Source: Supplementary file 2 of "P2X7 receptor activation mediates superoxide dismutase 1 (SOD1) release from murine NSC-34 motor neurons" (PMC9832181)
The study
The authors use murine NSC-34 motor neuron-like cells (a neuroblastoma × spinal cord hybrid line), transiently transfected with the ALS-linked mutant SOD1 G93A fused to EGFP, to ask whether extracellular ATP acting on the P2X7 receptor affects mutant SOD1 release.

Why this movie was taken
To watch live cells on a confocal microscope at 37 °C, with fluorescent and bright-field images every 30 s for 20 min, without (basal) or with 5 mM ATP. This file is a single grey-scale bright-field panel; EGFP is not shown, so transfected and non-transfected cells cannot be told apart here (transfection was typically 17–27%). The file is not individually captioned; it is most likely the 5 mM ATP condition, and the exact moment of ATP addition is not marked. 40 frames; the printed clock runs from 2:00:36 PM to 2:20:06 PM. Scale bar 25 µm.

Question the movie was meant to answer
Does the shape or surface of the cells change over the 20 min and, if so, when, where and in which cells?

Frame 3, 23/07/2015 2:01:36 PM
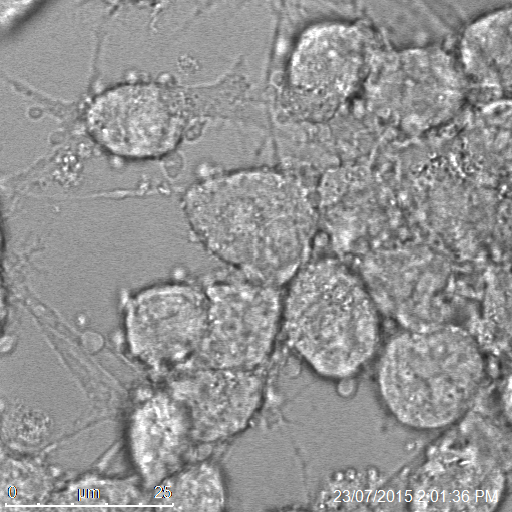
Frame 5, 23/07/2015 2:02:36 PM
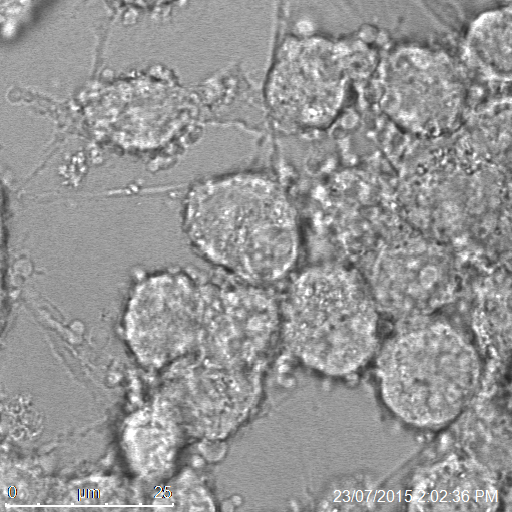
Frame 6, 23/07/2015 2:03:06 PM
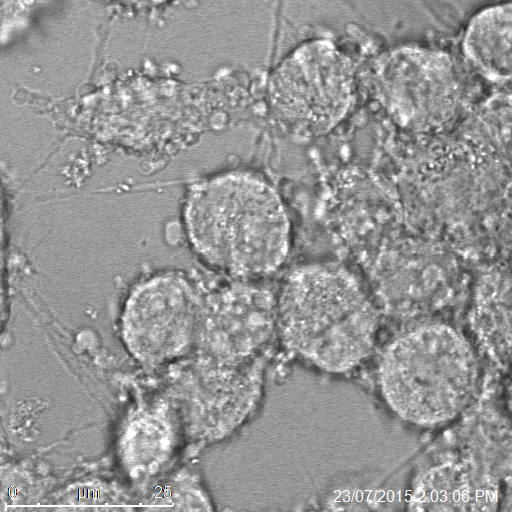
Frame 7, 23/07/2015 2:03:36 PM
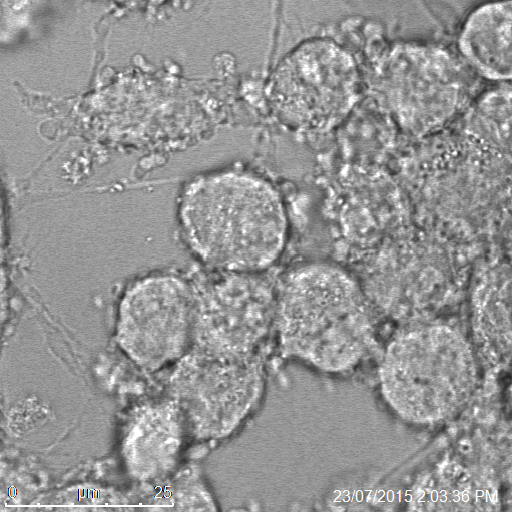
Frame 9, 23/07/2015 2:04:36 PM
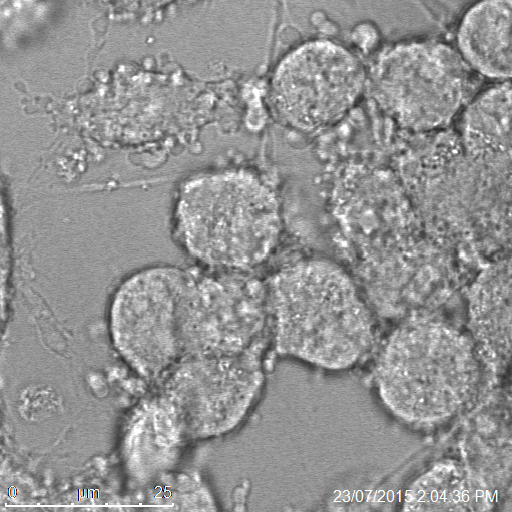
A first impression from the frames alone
The spindle cell regains its length while blebbing is at its height. The cell shortens to about 15 µm by frame 3, then returns to nearly 22 µm by frame 7 along roughly its original axis, while blebs crowd its rim and its dark edge fades. Rounding and blebbing are usually taken as one contractile state, but here they separate within about two minutes. The end processes or microtubules may have stored the original geometry and pulled or pushed the body back along retained tracks. Flattening through lost turgor or a leaky membrane is an alternative.

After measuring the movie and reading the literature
One blebbing cell stretches back along its tails
After ATP, one spindle-shaped motor-neuron-like cell, out of five followed in a single movie, pulls in by about a quarter within a minute and then regains its length along its old axis over about two minutes while still covered in blebs.

The missing tests come first. No basal or P2X7-blocked movie was supplied, and no actin, myosin, tubulin, height or dye signal exists for this cell, so its cause cannot be settled. The three supplementary movies are one field in three views.

What is seen is one isolated spindle-shaped NSC-34 cell, with no visible SOD1-EGFP in the overlay. Hand-traced outlines, blebs excluded, give a long axis of 19.5 µm in frame 1, 14.5 in frame 3, 17.4 in frame 5, 20.7 in frame 7 and 22.1 in frame 12, with jitter near 0.5 µm. The axis matches the original within error. Blebs are few in frame 3, crowded by frames 5-7, and activity in this cell stays up to the end of the movie. One unblinded tracer made the outlines, and the right end blurs from frame 6.

The count is small. Of five cells followed, this one alone regains full length on its old axis while blebbing stays high. The left oval cell also regains its height by frame 9, but its blebbing then wanes; the lower EGFP cell partly re-lengthens on a turned axis; two stay rounded. The separation of rounding from blebbing is thus a one-cell observation.

Focus alone does not explain it, though it did drift: the EGFP aggregate blurs, the authors refocused at 20 min, and one of three neighbour rims fades somewhat, while two do not. The cell is still long in the refocused panel.

The plainest account needs no hidden memory. At its shortest, the cell still has flat tails attached at both poles. Texture appears in the outer right tail in frames 4-6, beyond the traced soma end, although blebs and a loose clump could add to it. This fits cytoplasm refilling attached tails after contraction eases. Footprint area also rises by a third, so non-lytic swelling through open P2X7 remains a real rival. Lysis is unlikely: bleb turnover continues for about 17 min and population LDH release is low.

The paper shows this very cell in Fig. 5C and marks one of its blebs, but in the passages read does not describe the loss and return of length. Receptor-driven contraction with blebs, and blebbing during spreading, are known (PMC3179504), as is respreading along retained fibres after mitosis (PMC7614879). What is left is a single new example of known behaviour.

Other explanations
1. Flattening or swelling from P2X7 ion entry or leak (about 0.25). For: P2X7 admits cation dye in these cells, area rises and the rim fades. Against lysis: bleb turnover continues for about 17 min and population LDH release is below 6%, although LDH is not single-cell. Non-lytic swelling is not excluded. A dye would not decide it alone, as open P2X7 itself admits dye.
2. Blebs or tail counted as soma (about 0.12 as main cause). For: one unblinded tracer, ambiguous right edge from frame 6. Against: lengthening is already seen in frames 4-5, and both ends move outward (left 87 to 74 px, right 184 to 216 px).
3. Focus change (about 0.08 as sole cause). For: EGFP aggregate peak falls 232 to 135 by frame 9, the authors refocused at 20 min, and 1 of 3 neighbour rims fades from 49 to 43. Against: 2 of 3 rims do not fade, and in the refocused 20-min panel the cell is still long, about 20 µm by eye.
4. Microtubules storing the geometry: untested here and not required, since the tails are still visible.

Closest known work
Nearest: PMC3179504 (passages opened). Substance P makes U373MG cells bleb within about 1 min and stop within minutes; HEK293-NK1R cells contract rapidly, then form blebs that lead to new adhesion points; it also says blebbing occurs in the initial phase of cell spreading. Same: receptor-triggered contraction, blebbing compatible with spreading. Left as new: recovery of the old axis along retained tails during ATP, in one cell.
PMC7614879 (passages opened): mitotic cells respread along retraction fibres, a memory of interphase shape; same geometry, not ATP.
PMC10165398 (passages opened): interphase rounding downstream of ROCK leaves retraction fibres; blebbing was deliberately avoided and adhesions slipped.
PMC10329692 (passages opened): neuronal lines recover from shrinkage and blebbing after ethanol is removed, after hours of exposure.
PMC9570466 (passages opened): a P2X7 agonist raises astrocyte size and protrusions over hours.
PMC6391022 (abstract only): bleb inflation redistributes cytoplasm without volume change.
Norman et al. 2010, Biophys J, on blebbing in spreading and retracting cells: seen only as a reference, not found by title search, so it could already cover this.

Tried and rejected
Automatic texture segmentation at four settings merged neighbours in most frames after 4 and was not used for length. An along-axis texture threshold ran into the neighbouring cell. Phase-correlation drift was unreliable because the cells themselves change. Corrected on re-check: I first said that no neighbour's rim fades, but one does somewhat (49 to 43); and I first said that the tail fills before the soma arrives from a box that overlaps the soma from frame 5, now replaced by boxes farther out, which are themselves confounded by blebs and a loose clump. I also first missed that the left oval cell regains its height. The two other movies cannot serve as repeats or controls.

